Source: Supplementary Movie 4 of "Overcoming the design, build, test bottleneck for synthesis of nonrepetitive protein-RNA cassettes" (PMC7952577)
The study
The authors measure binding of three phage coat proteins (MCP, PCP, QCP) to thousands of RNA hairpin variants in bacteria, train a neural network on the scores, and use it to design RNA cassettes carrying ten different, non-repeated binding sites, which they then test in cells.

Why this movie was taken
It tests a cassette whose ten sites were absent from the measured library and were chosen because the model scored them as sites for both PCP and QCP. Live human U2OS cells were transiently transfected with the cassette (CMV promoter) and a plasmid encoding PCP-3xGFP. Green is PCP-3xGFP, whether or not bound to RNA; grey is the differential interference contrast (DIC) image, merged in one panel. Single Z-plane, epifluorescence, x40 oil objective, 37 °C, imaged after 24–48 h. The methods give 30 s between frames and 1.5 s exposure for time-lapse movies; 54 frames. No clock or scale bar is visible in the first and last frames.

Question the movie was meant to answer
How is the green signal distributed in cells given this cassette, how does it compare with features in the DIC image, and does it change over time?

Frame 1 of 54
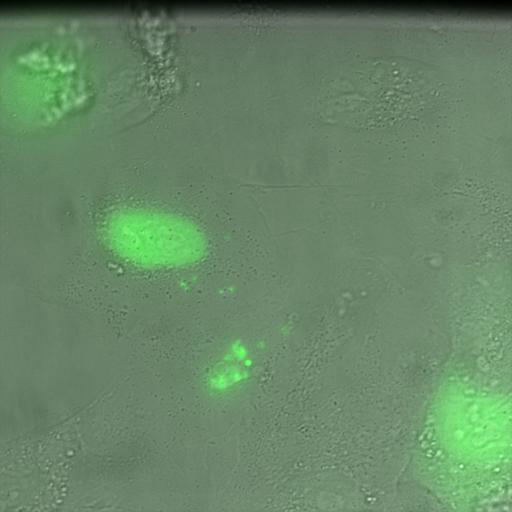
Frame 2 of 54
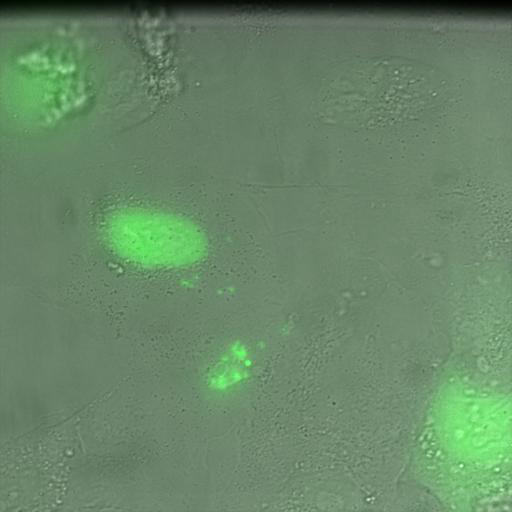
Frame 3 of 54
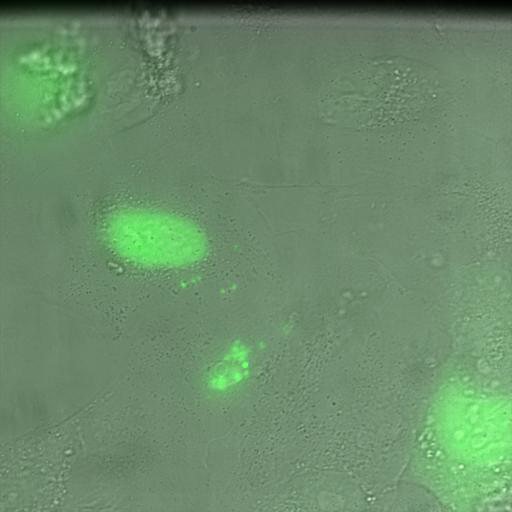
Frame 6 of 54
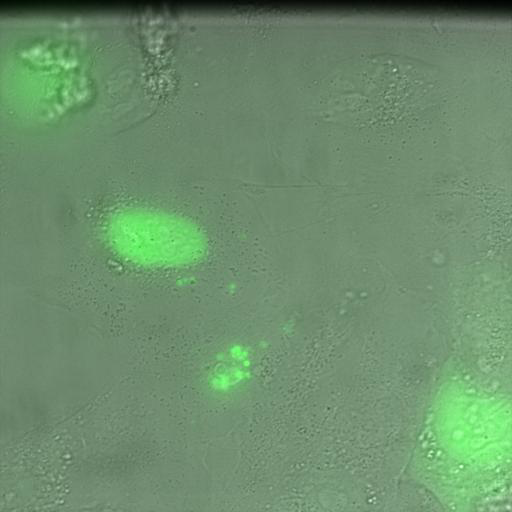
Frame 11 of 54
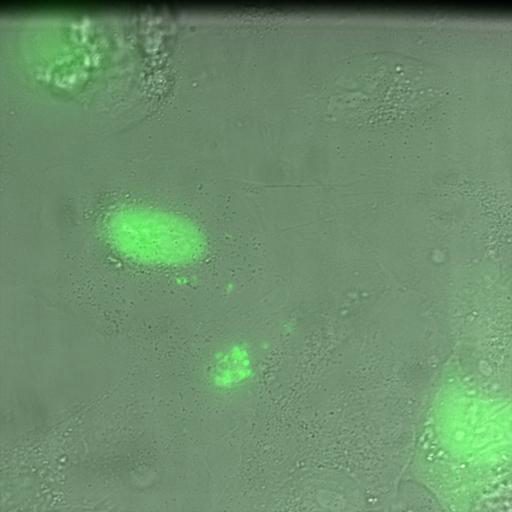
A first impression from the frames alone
Slow drift of roughly the same direction and size carries the clump's outer end, outlying GFP bodies and a GFP-poor DIC body past a stationary nucleus and released granule. Seen: judged by eye across the sheets, the outlying punctum and the hazy patch both shift by about 5 µm over the movie (assuming a 20 µm nucleus), up and toward the right-edge cell, and keep roughly the same spacing. The clump's outer end moves somewhat less in the same direction, and a separate round DIC body moves a similar distance. The nucleus hardly translates, and after its release the bright granule below the clump ends near where it was at frame 25, so stage drift does not explain this. Inference: at roughly 0.2 µm/min, the steady shared component looks more like slow cytoplasmic flow, a moving cell margin or migration of an overlapping cell than transport of separate particles, and the faster shuffling is added to it. It refines the earlier reading that the clump moves nearer the nucleus: the clump may sit in a different mechanical compartment, perhaps another cell, from the perinuclear puncta.

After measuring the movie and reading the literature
A patch of cell interior slowly slides along
In one field of one movie, a cluster of glowing granules, two outlying specks and some unlabelled grains beside it creep the same way by about a quarter of a nuclear length in 26 minutes while the material around them mostly does not, and this looks like ordinary cell movement.

The first reader saw several bodies creep the same way while the nucleus and a released granule stayed put, and proposed slow flow or a moving cell margin.

What failed comes first. If one flow carried these bodies they might share short-term motion: 0 of 6 pairs do. If the flow reached the round DIC body, material between should follow: 0 of 3 vesicles do, and the gap has almost no net flow. Cell borders and motors cannot be tested without a membrane marker or drugs.

The net drift is real. In this one field, 4 of 4 named bodies move 22-25 px up-right over 53 intervals: punctum 25, patch 22, clump outer end 23, round body 23; the clump's inner end moves 22, and kymograph lines are near parallel. The stage is steady to about 2 px. By the Fig. 6c bar, read by eye, this is 9-10 um, about twice the reader's figure.

Neither of the 2 references is still. The nucleus moves 6 px the same way, and the released granule goes about 11 px the other way and then 8 px back at the pace of the patch and clump end.

What is left is small: the clump, punctum, patch and some GFP-poor granules just right of the clump. Even here the clump deforms: its centroid moves 15 px sideways and, late on, gains only 2 px while the punctum gains 14. The GFP-poor granules slow in the second half, and my flow method recovers a known shift only roughly. Perinuclear puncta go the opposite way, though those tracks may hop.

Aligned patches of DIC drift occur in 4 of 4 other movies, but large ones in 3 of 4, including the non-cognate control and excluding Movie 2; no noise threshold was set. Fluorescent bodies tracked in Movies 2 and 5 move only about 4-6 px. So slow reshaping of a cell is a sufficient but untested cause (about 60%); similar directed transport of separate bodies remains possible.

Whether the clump is in another cell cannot be told: diffuse green resolves no border, and cytoplasm under the nucleus drifts as well, though upward.

The paper shows this field as a still in Fig. 6c and reports no drift in passages read. Nearest known is organelle co-movement in egg extract; the vesicle cloud with escapers is also known. Only a single example is added. Verdict: real, local, probably ordinary; the broader shared-flow claim is not upheld.

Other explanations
Single flow or margin from clump to round body: 0 of 3 vesicles between and no gap flow support it; about 7%, only if the round body is in another layer. Independent transport with agreement by chance or common polarity: for, 0 of 6 residual correlations and punctum and clump differing in frames 36-54; against, equal net drift and partly following GFP-poor granules; about 25%. Clump in a different, overlapping cell: may be true together with either; for, shear beside the clump and a nucleus moving about a quarter as far; against, nucleus-side cytoplasm drifts too (granule cluster -3,-19 px; domain 0.5,-9 over 26 frames), and diffuse green shows no resolvable border; about 20%, undecidable here. Stage or focus: stage excluded; focus changes slowly (nuclear DIC contrast 4.0 to 5.7), which could change apparent positions slightly but not give 23 px; under 5%.

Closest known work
Nearest opened: PMC7759381 (passages): organelles seen in DIC, ER, microtubules and F-actin co-move as a deforming gel with saltatory motion on top, in frog egg extract. Same: regional co-movement with local departures. Different: extract asters, full flow maps and perturbations; here one U2OS field, unlabelled. PMC4930482 (passages): perinuclear cloud of relatively immobile endosomes and lysosomes that single vesicles leave. Same: cluster plus escaper; different: marked organelles, about 5 min, no slow cloud drift in passages read. PMC9649756 (passages): later coat-protein RNA granules; passages returned nothing on drift. PMC6125338 (abstract only): vesicle fluctuations depend on myosin-II. Left as new: only this single example, no new principle.

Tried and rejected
Integer-peak flow was quantised to 10 px; redone subpixel. Movie 7 punctum track was lost, ignored. Detrended correlation as proof of shared carriage failed; comparison pair sharing pixels, clump inner end and centroid, gave 0.55, so it is only a weak positive control. Single-spot clump tracks hopped. Cell borders from diffuse green failed: blocky chroma, levels 28-35. My first draft called one template track '13-granule' and cited all drift domains equally; both corrected.

